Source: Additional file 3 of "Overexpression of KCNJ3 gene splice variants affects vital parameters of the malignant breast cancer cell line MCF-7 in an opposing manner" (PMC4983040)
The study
The authors made MCF-7 human breast cancer cell lines that permanently overexpress one splice variant of the potassium channel subunit GIRK1 (GIRK1a, GIRK1c or GIRK1d, each fused to eYFP), or eYFP alone as control, and compared adhesion, proliferation, wound healing, invasion, motility and angiogenesis.

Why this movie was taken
It is an example from the scratch wound assay, here with cells overexpressing full-length GIRK1a; companion movies show the eYFP control and GIRK1d cells. The identification rests on file order, as no label is printed in the frames. A confluent monolayer in a 24-well plate was scratched in a straight line with a pipette tip, washed once to remove debris and given growth medium. Single-panel greyscale transmitted-light time lapse; no fluorescence is shown. Images were taken every 1 h over 72 h (72 frames in the file). No clock or scale bar is printed.

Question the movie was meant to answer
How do the cell sheets on either side of the scratch behave over time, and does the cell-free gap change in these GIRK1a-overexpressing cells?

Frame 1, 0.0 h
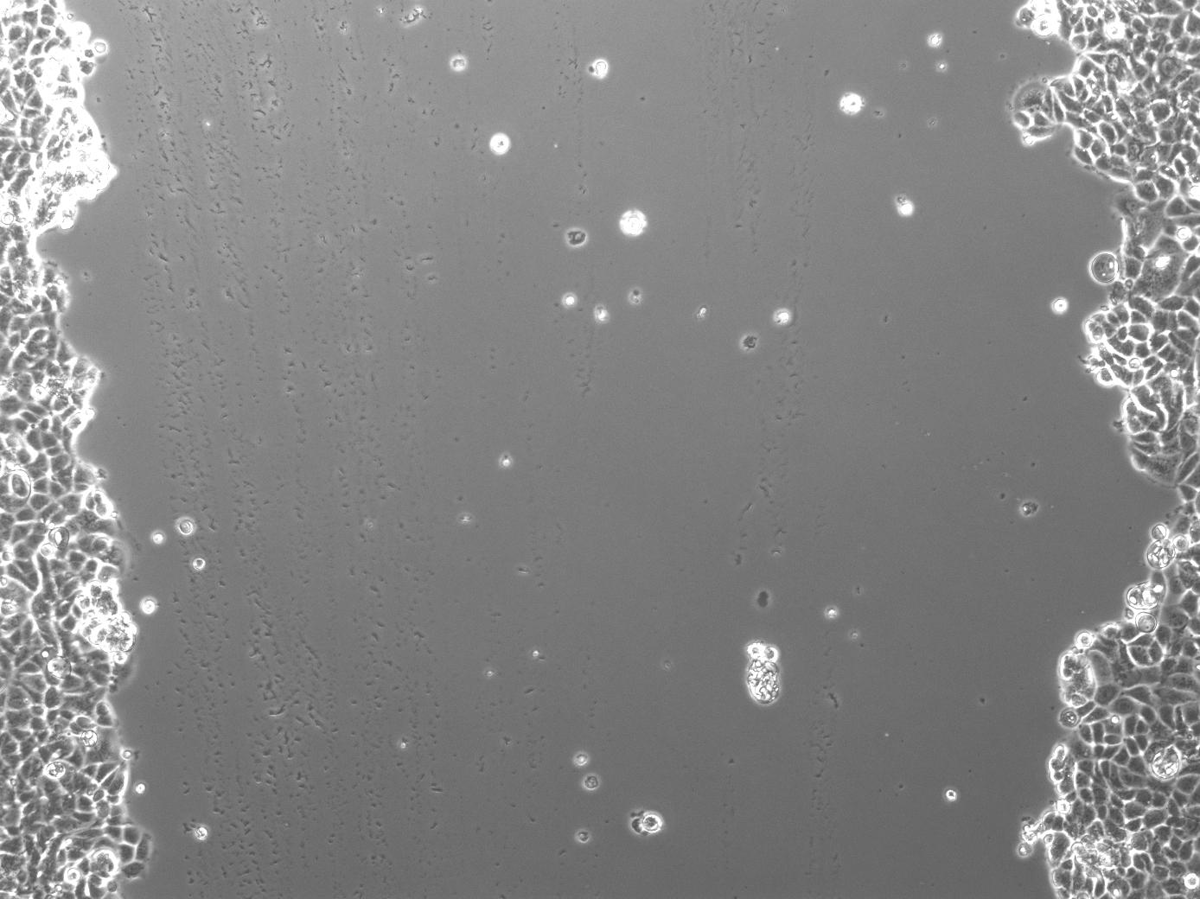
These are MCF-7 cells, a breast cancer line that keeps much of its epithelial character: neighbours hold together through E-cadherin junctions and form a cobblestone sheet. Scratching gives border cells a free side. In epithelial sheets generally, such cells extend Rac- and actin-driven lamellipodia, grip the substrate through integrins and pull followers along by their junctions, while over 72 h division adds cells behind them. The experiment asks whether extra GIRK1a, a subunit of G-protein-gated inward-rectifier potassium channels, alters this response. GIRK1 usually needs a partner subunit, but MCF-7 cells have GIRK2 and GIRK4, and in later work GIRK1 overexpression made their resting potential more negative (PMC6917815). Membrane potential, cell volume or adhesion signalling are therefore plausible routes, but nothing here reports them, and one movie without its control cannot isolate the effect.

At this point the sheets are freshly injured and have not visibly begun to advance. Tightly packed polygonal cells flank a gap spanning about 80% of the field, and their margins are ragged, with phase-bright clumps where the tip probably peeled and folded the sheet back. Few border cells show a broad, thin lamella. The rounded, refractile cells and small cluster in the gap are probably dislodged survivors or dying cells, while streaks parallel to the scratch suggest scored plastic or residue left by the tip.

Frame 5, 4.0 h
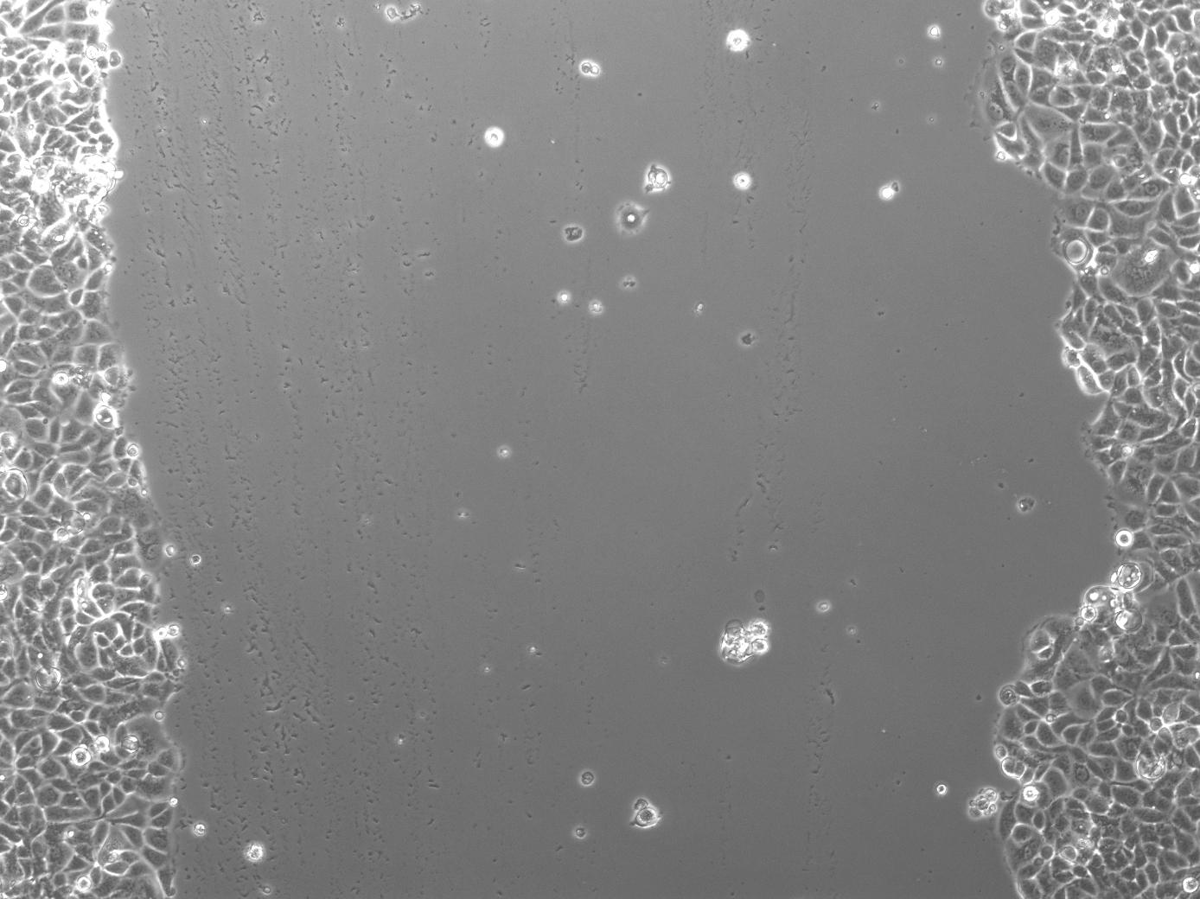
Both sheets are now closing on the gap as coherent epithelia, narrowing it by roughly a tenth while marks on the plastic stay put. Much of this early advance is probably re-spreading. Cells folded back or compressed at the margin relax, the bright heaps on one side thin out, and cells several rows behind the edge become broader and flatter. Four hours is too short for division to supply much of this area.

The notches in both margins fill most, while the heaped bulge on one side barely advances, so that border straightens. Contractile actin along concave edges could contribute, but spreading of uncrowded cells would look similar. Border cells now show flatter, thin fronts, consistent with lamellipodia, yet neighbours stay joined and no cell visibly breaks away, suggesting intact junctions.

In the gap, a few previously rounded cells have flattened and put out short processes, so at least some are viable survivors regaining substrate adhesion.

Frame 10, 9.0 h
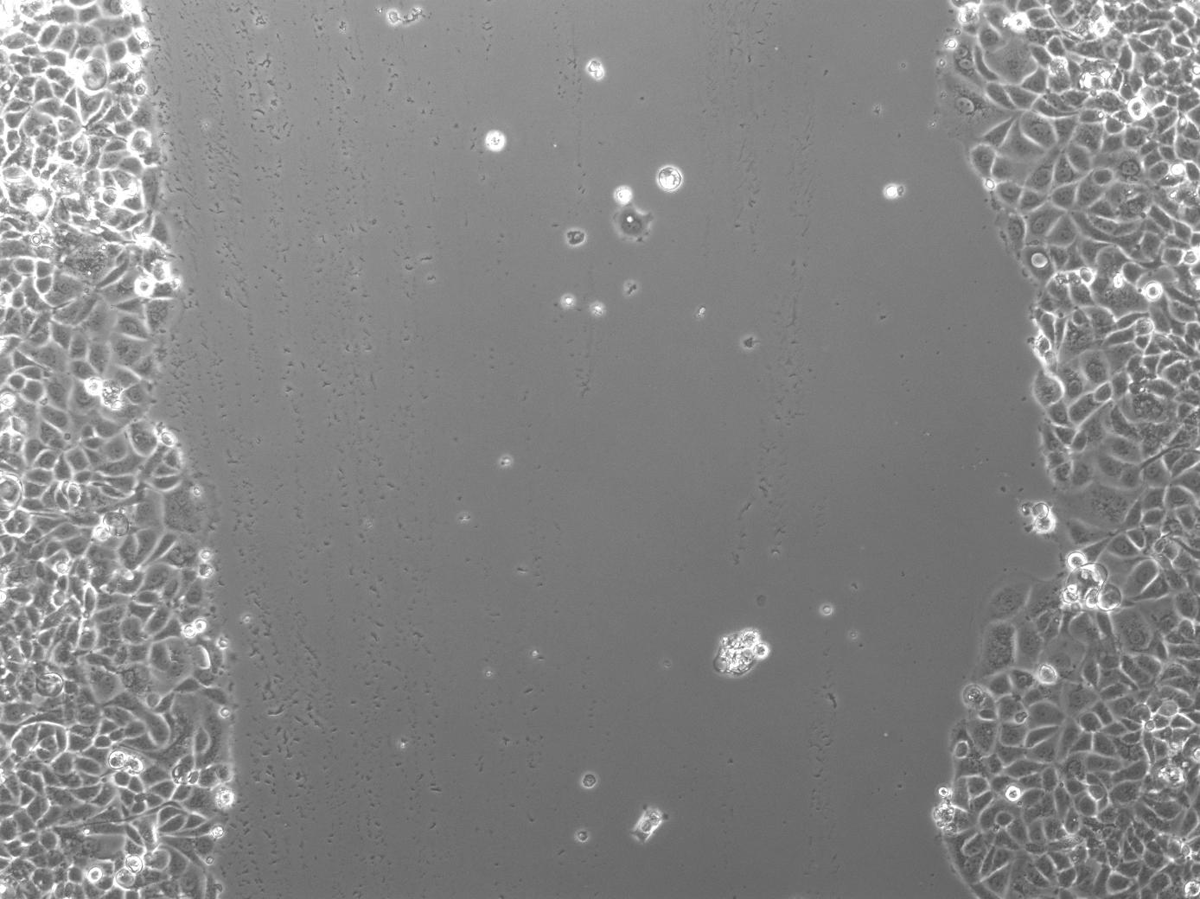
Both sheets are advancing by steady collective migration, each gaining roughly one to two cell widths in five hours and narrowing the gap by about another tenth. The near-constant hourly progress suggests sustained crawling, not just elastic recoil after injury. Border cells keep thin, flat fronts while rows behind them broaden and stay joined, consistent with lamellipodial traction passed backward through junctions, although neither force nor junction proteins are visible here.

The heaped margin, which lagged earlier, now opens out: its bright, folded cells become fewer and flatter as its border moves forward, so spreading still contributes. Cells at the deep notch on the other side do not outrun the lobe beside it. The preferential notch filling noted at 4 h has therefore not continued there, weakening the case for strong purse-string contraction.

In the gap, one partly spread cell rounds up around 7 h and stays round. It could be entering mitosis or losing adhesion, but no division follows by 9 h. The isolated survivors add little to closure.

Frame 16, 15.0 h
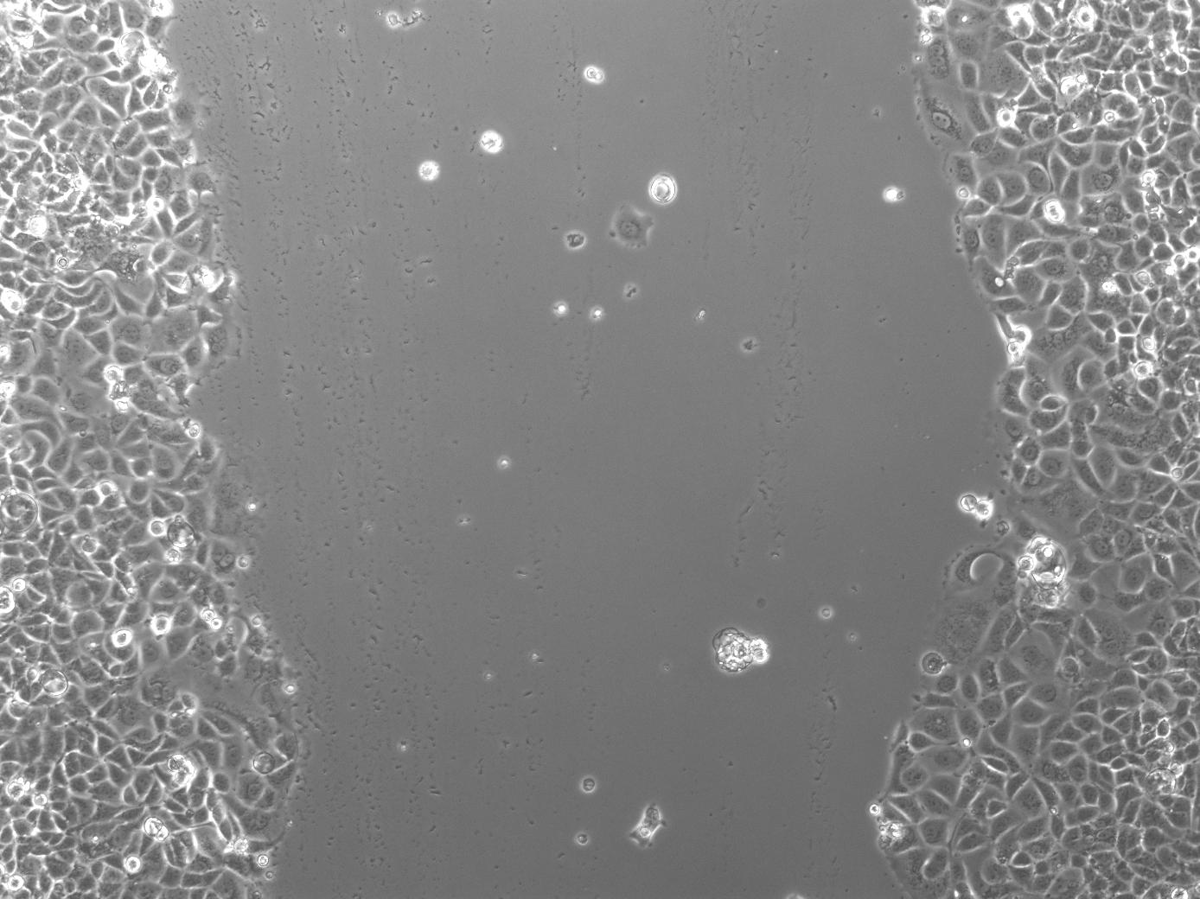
Both sheets keep crawling inward, narrowing the gap by roughly another tenth in six hours with no burst or stall, so closure remains slow and collective. The advance is uneven. On the formerly heaped side, one lobe pulls ahead, and from about 12 h the cells just behind its front become very broad and thin. This suggests that front-row traction is drawing followers out faster than new cells can fill the space. On the opposite side, cells spread into the deep notch, and the refractile clump there rides forward with the sheet.

By 15 h a flat border cell beside that clump, spread an hour earlier, has become a crescent around a smooth, rounded opening. Its outer side stays spread while the inner side withdraws, so it probably contracted between adhesions it still holds, although pull from neighbours could do the same.

Bright rounded cells appear and vanish within the sheets, probably including some mitoses, though hourly images rarely resolve daughter pairs. In the gap, one round cell drifts beside another and then away. That looks like division but is more likely loose attachment. Neighbouring survivors hold broad lamellae or short processes. No round cell in the gap visibly divides, weakening the mitosis reading of the 7 h rounding.

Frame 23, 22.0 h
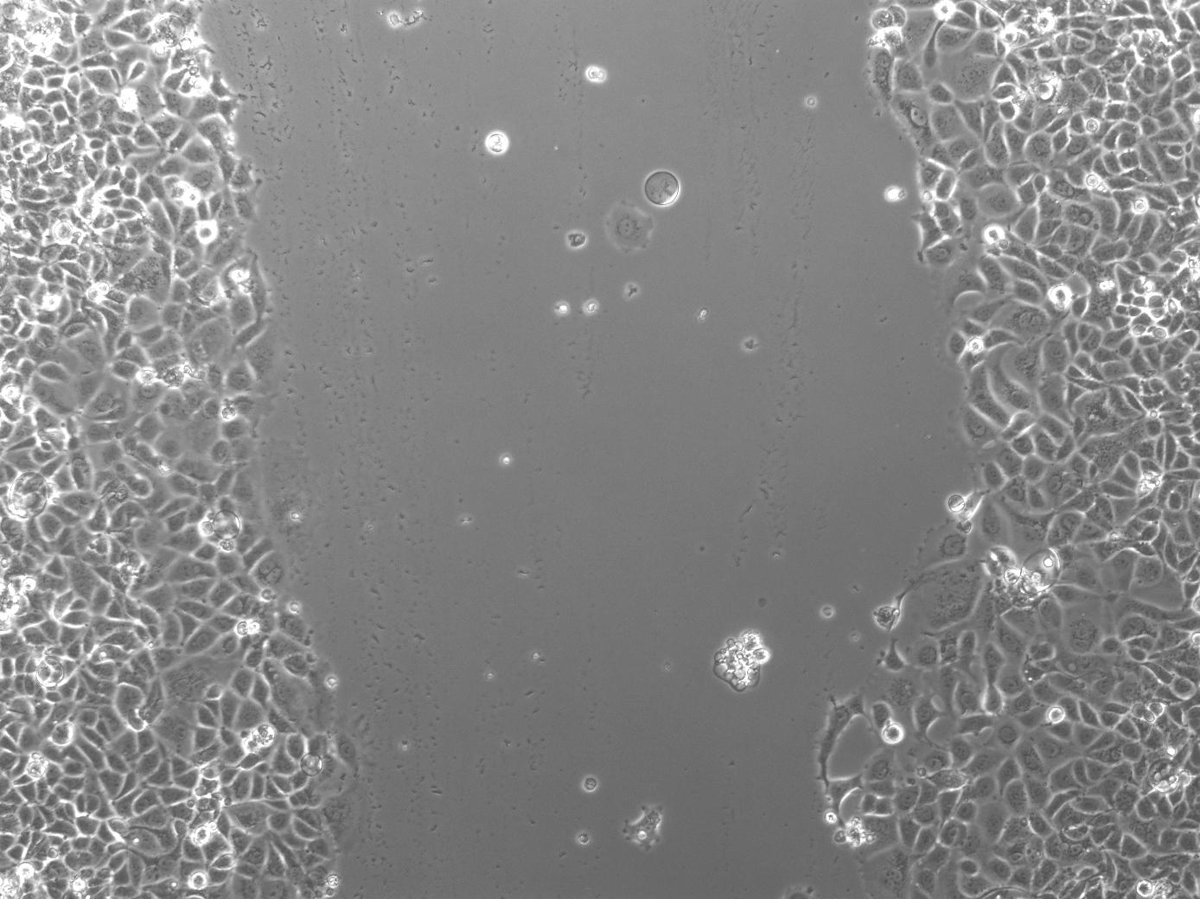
Both sheets keep advancing collectively, narrowing the gap by roughly another 10 to 15% in seven hours, while single border cells now repeatedly collapse and leave openings in the margin. Beside the notch, the opening seen at 15 h is filled at 16 h, but crescents return there at 17–18 h. By 21 h a front cell is only a curved strand ending on a small round cell that has ridden with this border for hours. Farther along the leading lobe, the front is continuous until 20 h. By 21 h a rounded hole lies just behind it, leaving a thin arch of border cells that persists at 22 h. Contraction between lasting adhesions would explain how fast the holes appear and their smooth curved edges; outward traction exceeding adhesion to followers could also contribute.

On the opposite side, a similar crescent opens in a broad lamella at 16 h, another forms beside it at 19 h, and both are largely smoothed over by about 20 h, so such breaches can be repaired.

In the gap, one large round cell swells into a pale, smooth disc, suggesting membrane failure and death, while its spread neighbour flattens further. A loose cell drifts to the margin by 17 h and is then lost from view, too fast for crawling.

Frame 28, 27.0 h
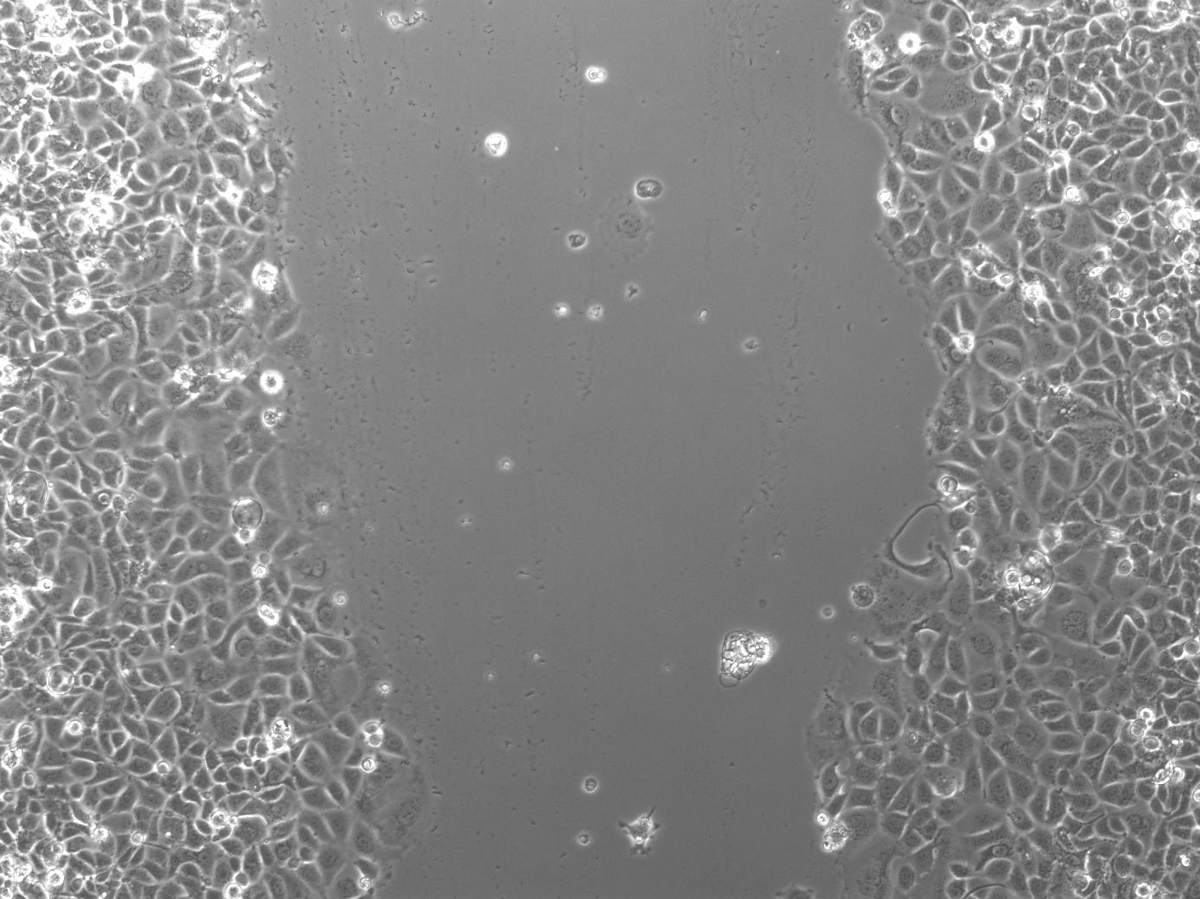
The border cells repair the breach reported at 22 h while both sheets keep advancing, narrowing the gap by roughly another 10%. The hole behind the leading lobe shrinks from 23 h and is nearly gone by 25 h, leaving a continuous front. Spreading by surrounding cells best explains the repair; contraction around the hole could help. By 25 h a crescent bounds a new opening at the notch, thins to a curved strand at 26 h and persists at 27 h, so the collapse recurs at this site. The small round cell at which the earlier strand ended is still round at the front, and a broad, granular flat cell now spreads behind it, so that strand was a passing shape of a living margin.

On the opposite side, two exceptionally broad, flat cells enlarge at the border. Advance is greatest beside the lower one, consistent with leader-like traction, though neighbours remain joined. Bright rounded border cells nearby may be mitotic, but no daughters are resolved.

In the gap, the swollen disc collapses to a small, dense remnant between 25 and 26 h, strengthening the death reading. Its flat neighbour persists.

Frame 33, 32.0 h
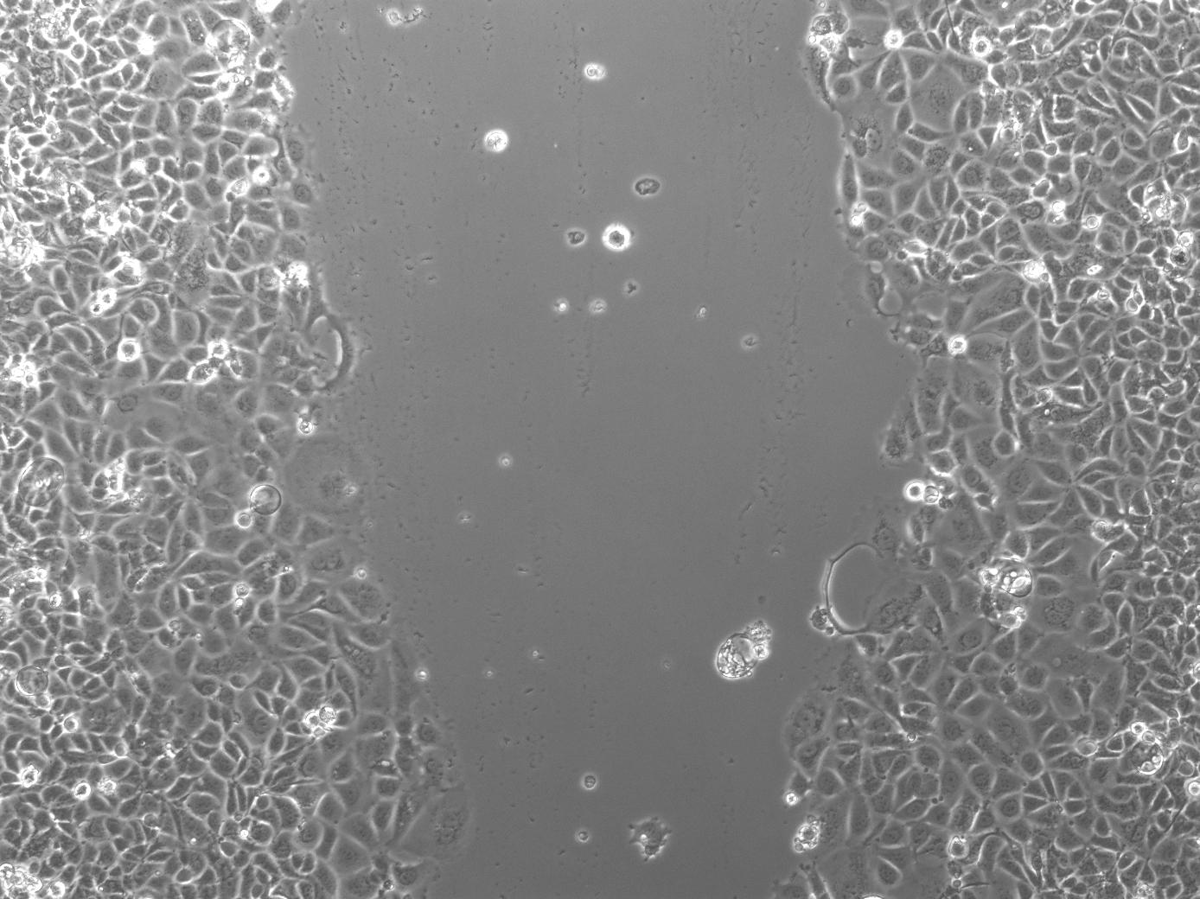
Both sheets keep advancing collectively, narrowing the remaining gap by roughly 10 to 15%, while the border repeatedly opens and reseals. The strand at the notch straightens at 28 h and its opening is gone by 29 h. A broad, granular flat cell fills that front at 29 h, two smooth rounded openings appear behind its spread margin at 30 h, and by 31 h they form one large hole behind a thin arched strand that persists at 32 h. The outer edge moves only modestly while this happens. The cell body and lamella have therefore probably retracted between adhesions still held at the front, rather than the front pulling suddenly ahead, although follower tension may help. A similar crescent-shaped opening forms on the opposite border at 32 h.

On that border, a round cell becomes two-lobed at 28 h and is replaced by joined cells at 29 h, consistent with division. The lower broad border cell moves forward with the most advanced part of its sheet, supporting a leader-like role. The upper one stays broad but moves little, so flattening alone does not make a leader.

In the gap, the flat survivor draws one side in to a concave edge at 29 h, partly recovers, then is round by 32 h, perhaps entering mitosis or losing adhesion. It has no sheet pulling on it. The spiky survivor rounds at 28 h, then puts out processes again without dividing, so rounding here can be reversible.

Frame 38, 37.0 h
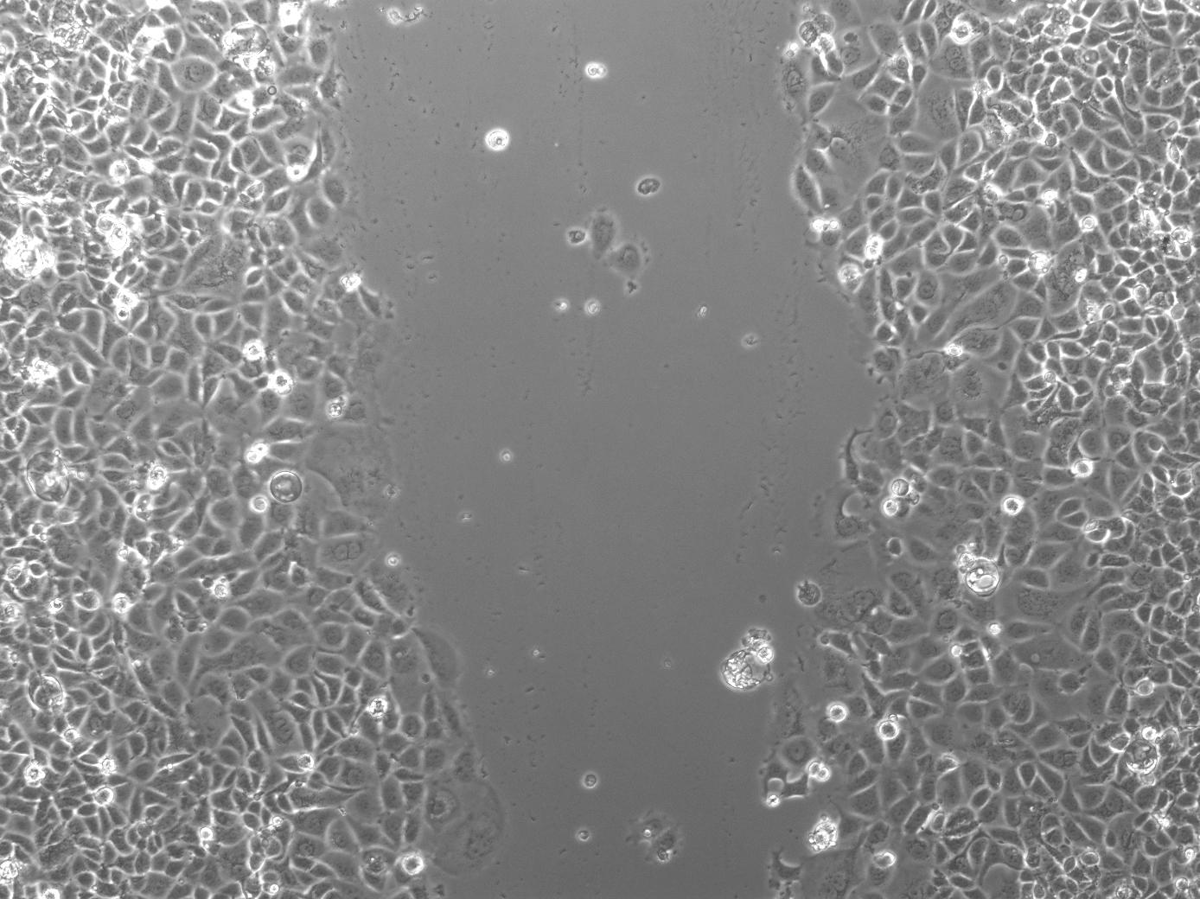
The survivor that rounded by 32 h divides, so it had entered mitosis rather than lost adhesion. It splits into two joined bodies at 33 h, and both daughters re-spread side by side from 34 h, each still flat at 37 h. These cells can therefore proliferate without sheet contact, though one division adds little area to the gap.

Both sheets keep crawling inward, narrowing the gap by roughly 15%. Border cells seal the crescent on the formerly heaped side within an hour, and a broad, thin front advances there. Opposite, the arched strand shortens at 33 h and is lost as an arch by about 35 h, while cells behind spread into the opening. A round cell left just ahead of that front was probably part of the strand's anchorage. Smaller openings reappear near the notch by 36–37 h, so local strain continues without stopping closure.

The upper broad cell moves forward only modestly while neighbouring margin catches up, again arguing against leadership by size alone.

